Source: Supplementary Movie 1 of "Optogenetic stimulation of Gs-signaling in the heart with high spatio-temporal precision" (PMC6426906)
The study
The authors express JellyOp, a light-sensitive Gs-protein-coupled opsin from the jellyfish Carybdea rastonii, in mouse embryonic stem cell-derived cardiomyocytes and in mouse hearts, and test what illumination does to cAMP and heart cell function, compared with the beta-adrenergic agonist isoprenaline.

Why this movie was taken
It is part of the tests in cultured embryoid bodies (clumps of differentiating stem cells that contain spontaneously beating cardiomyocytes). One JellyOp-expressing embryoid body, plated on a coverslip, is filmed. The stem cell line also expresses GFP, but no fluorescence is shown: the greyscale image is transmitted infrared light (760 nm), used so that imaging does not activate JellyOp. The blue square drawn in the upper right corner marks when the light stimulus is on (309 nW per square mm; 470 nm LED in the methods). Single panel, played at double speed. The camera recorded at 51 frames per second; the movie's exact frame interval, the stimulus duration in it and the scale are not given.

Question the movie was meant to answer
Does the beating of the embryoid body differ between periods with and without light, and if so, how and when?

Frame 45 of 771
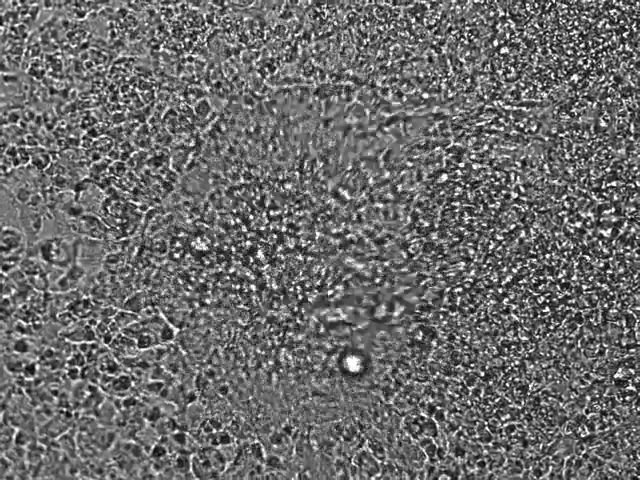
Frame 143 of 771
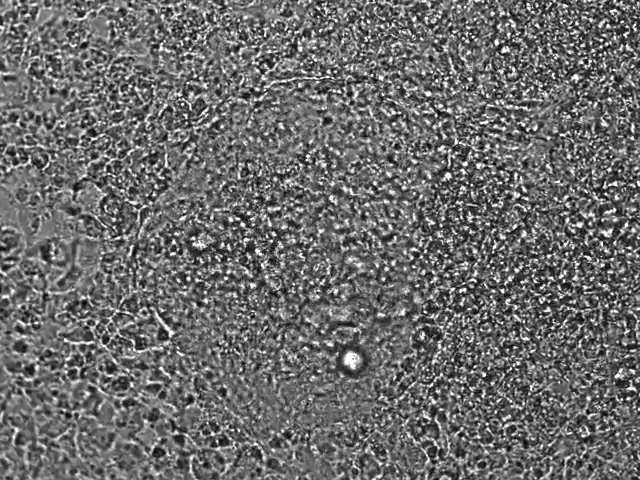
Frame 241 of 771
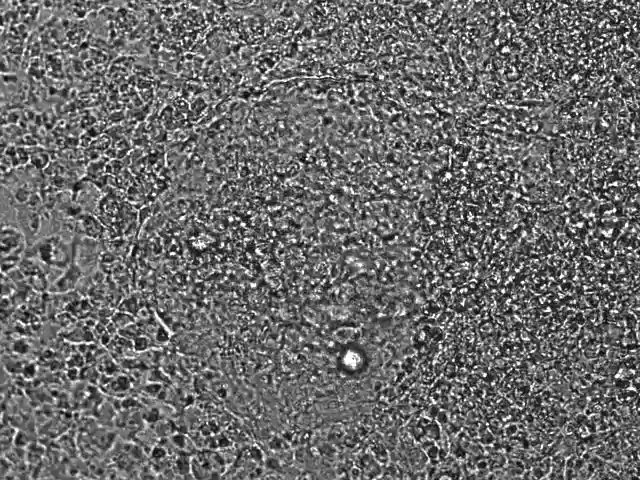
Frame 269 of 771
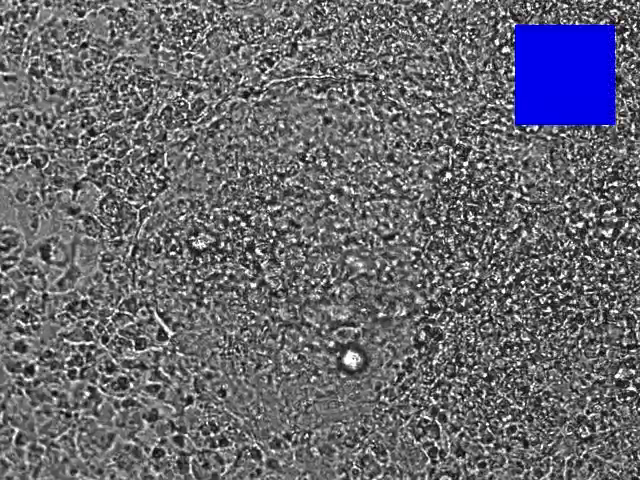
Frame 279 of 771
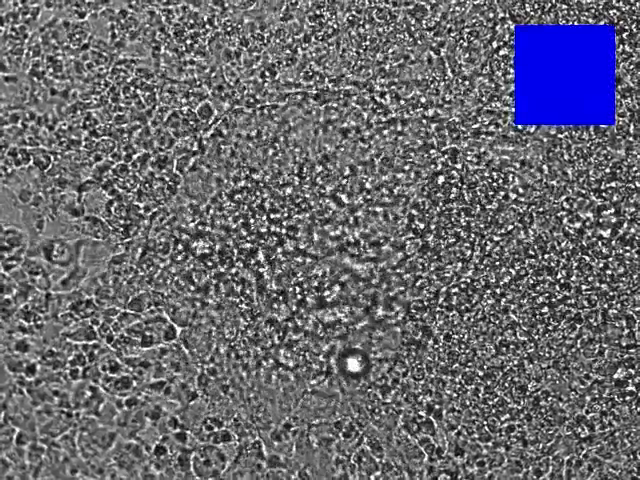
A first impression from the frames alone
Slow cycles divided by two run into the fast rhythm, suggesting a hidden pacemaker with 2:1 block before the switch. Beat times in the notes are about 45, 126, 206, 276, 349, then 384, 418, 451, 483, 514, 544, 572, 600. Half of each early interval is about 41, 40, 35 and 36.5 frames. The later intervals, taken from the beat times, are about 35, 34, 33, 32, 31, 30, 28 and 28. The halved slow cycles therefore join the fast series with almost no step, although 73 to 35 looks like a sudden halving. Inference: a pacemaker already cycling near 40 frames may have driven the muscle only on every second impulse. Gs signalling would then act in two ways, restoring 1:1 conduction near frame 384 and gradually speeding the pacemaker. The alternative is a jump to a different, faster pacemaker, with the near 2:1 ratio a coincidence. Rising cAMP in a single pacemaker explains the smooth part better than the halving. Sheet frames close to the expected hidden impulses (89, 241, 309) show no obvious twitch, so any blocked impulse left the visible muscle still.

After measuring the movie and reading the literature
Light jump in beating shows no hidden half-beats
In one filmed clump of heart cells, beating suddenly becomes about twice as fast roughly one and a half seconds after blue light begins; no blocked half-beat could be seen in the three slow cycles that could be checked, and the paper's own rate plot makes the near-exact doubling look coincidental, though electrical activity was not recorded.

This is one embryoid body and one light onset, with no electrical recording. A hidden pacemaker can therefore be made unlikely here, not ruled out.

The embryoid body beats slowly, is lit, and then abruptly beats more than twice as fast. The reader saw that halving the slow intervals makes one nearly smooth series, and proposed a hidden pacemaker with every second impulse blocked. The arithmetic holds in 4 of 4 slow cycles: 81.7, 78.5, 70.1 and 73.8 frames halve to 40.9, 39.2, 35.1 and 36.9, and the fast series starts at 34.2. But light appears at frame 269, so the shortening from 82 to 70 was essentially over before light and is not a Gs effect. The first fully lit cycle is still slow.

A blocked impulse might leave a local twitch. Three of the four expected midpoints can be tested; the fourth is spoiled by a compression refresh. In 3 of 3 the tissue only relaxes, with no reversal toward contraction. Artificial 0.3 px shifts of one block were found in 23 of 23 positions at each midpoint; 0.2 px shifts in 13 to 23. These were added after decoding, so losses in compression are untested, as are impulses that move nothing.

Does the starting site change? The strongest early blocks overlap between 4 slow and 5 usable late fast beats, but the early centroid lies about 40 px farther right in the fast ones. The first fast beats could not be read. A second pacemaker is therefore a live rival.

The source paper supplies the stronger test. Fig. 2b, cited with this movie, very probably plots this recording: rates derived from the movie match its dots around light onset. Its longer baseline wanders from about 34 to 65 bpm, so the neat halved series depends on the four intervals filmed. After light the rate falls through 80, 70 and 60 bpm without a gap, below the hidden pacemaker's supposed 73-86 bpm. If 2:1 block then set in, rates near 30 would follow; they return to the 40s. Scatter in recovery leaves room for irregular block, and light may alter conduction.

The best account, about 70%, is ordinary: cAMP sharply shortens a long, variable pause in the lead area, then the rate climbs. That mechanism is inferred, not seen. Rescue of failed ignitions by cAMP and switching between nonfiring and firing are known in sinoatrial cells. The authors already plot the jump; only the ratio near 2 (n = 1) goes unremarked.

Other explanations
1. Takeover by, or addition of, another faster pacemaker, about 12% (raised). For: one-cycle step; early centroid about 40 px farther right in 5 of 5 usable fast beats. Against: the slow-beat early blocks are still among the strongest in those 5; latency maps alike. Untested: the first six fast beats, whose onset maps were dominated by relaxation or codec noise.
2. Failed ignitions or irregular Wenckebach-like block, about 9%. For: scatter in Fig. 2b at baseline and in recovery; failed ignition is described in sinoatrial cells (PMC8063038). Against: no direct sign here.
3. Hidden pacemaker with constant 2:1 block (the reader's account), about 8%. For: halved intervals join in 4 of 4 cycles; an electrical event without movement is invisible here. Against: no twitch in 3 of 3 testable cycles; Fig. 2b baseline spread; rates below the hidden rate followed without a gap after light; the 41-to-35 trend precedes light.
4. Splice or frame-rate artefact, under 1%: no repeated frames and agreement with Fig. 2b.

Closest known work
Nearest: PMC6426906 (source, opened): Fig. 2b already plots this jump. Left over as new is only the remark that the first step is close to 2 (2.16 here, n = 1), which the paper does not discuss.
PMC8063038 (opened at passages): cAMP turns failed ignitions in dormant sinoatrial cells into regular firing; same idea of sub-threshold cycles rescued by cAMP, but single guinea-pig cells with voltage and calcium recording and no 2:1 ratio.
PMC7641277 (opened at passages): cAMP acting on HCN4 moves sinoatrial cells from nonfiring to firing, and nonfiring neighbours slow the node; not 2:1 block.
PMC8721037 (opened at passages): Gi counterpart in embryoid bodies; states that Melanopsin or JellyOp activation takes about 10-50 s in EBs.
PMC8178324 (abstract opening only, not opened): clusters beat with longer intervals than most of their single cells.

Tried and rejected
Whole-field jumps at 121, 241, 481, 601 and 721 are codec refreshes (period 120). Small rises in frame difference near 162 and 312, close to two predicted hidden beats, have the sign of relaxation, and similar bumps occur at 32, 150 and 250; they are reported because they fall near the prediction. Midpoint 239 is untestable. An exponential fit to the fast intervals was poorly constrained (tau 321 frames) and is not used. The first early-site measure was repeated with the blue-box area masked in all beats: of 12 fast beats examined, 382 to 572 and 655 triggered on relaxation or codec noise and were set aside. The statement in my first draft that the early area is simply the same was narrowed because the centroid shifts. Flow at 311 and 348 in a check gave no number because of the blue box and was repeated with a mask. Three searches for integer-ratio, missed-beat or exit-block behaviour in embryoid bodies or cardiomyocyte cultures gave no direct match; this is not proof of absence.

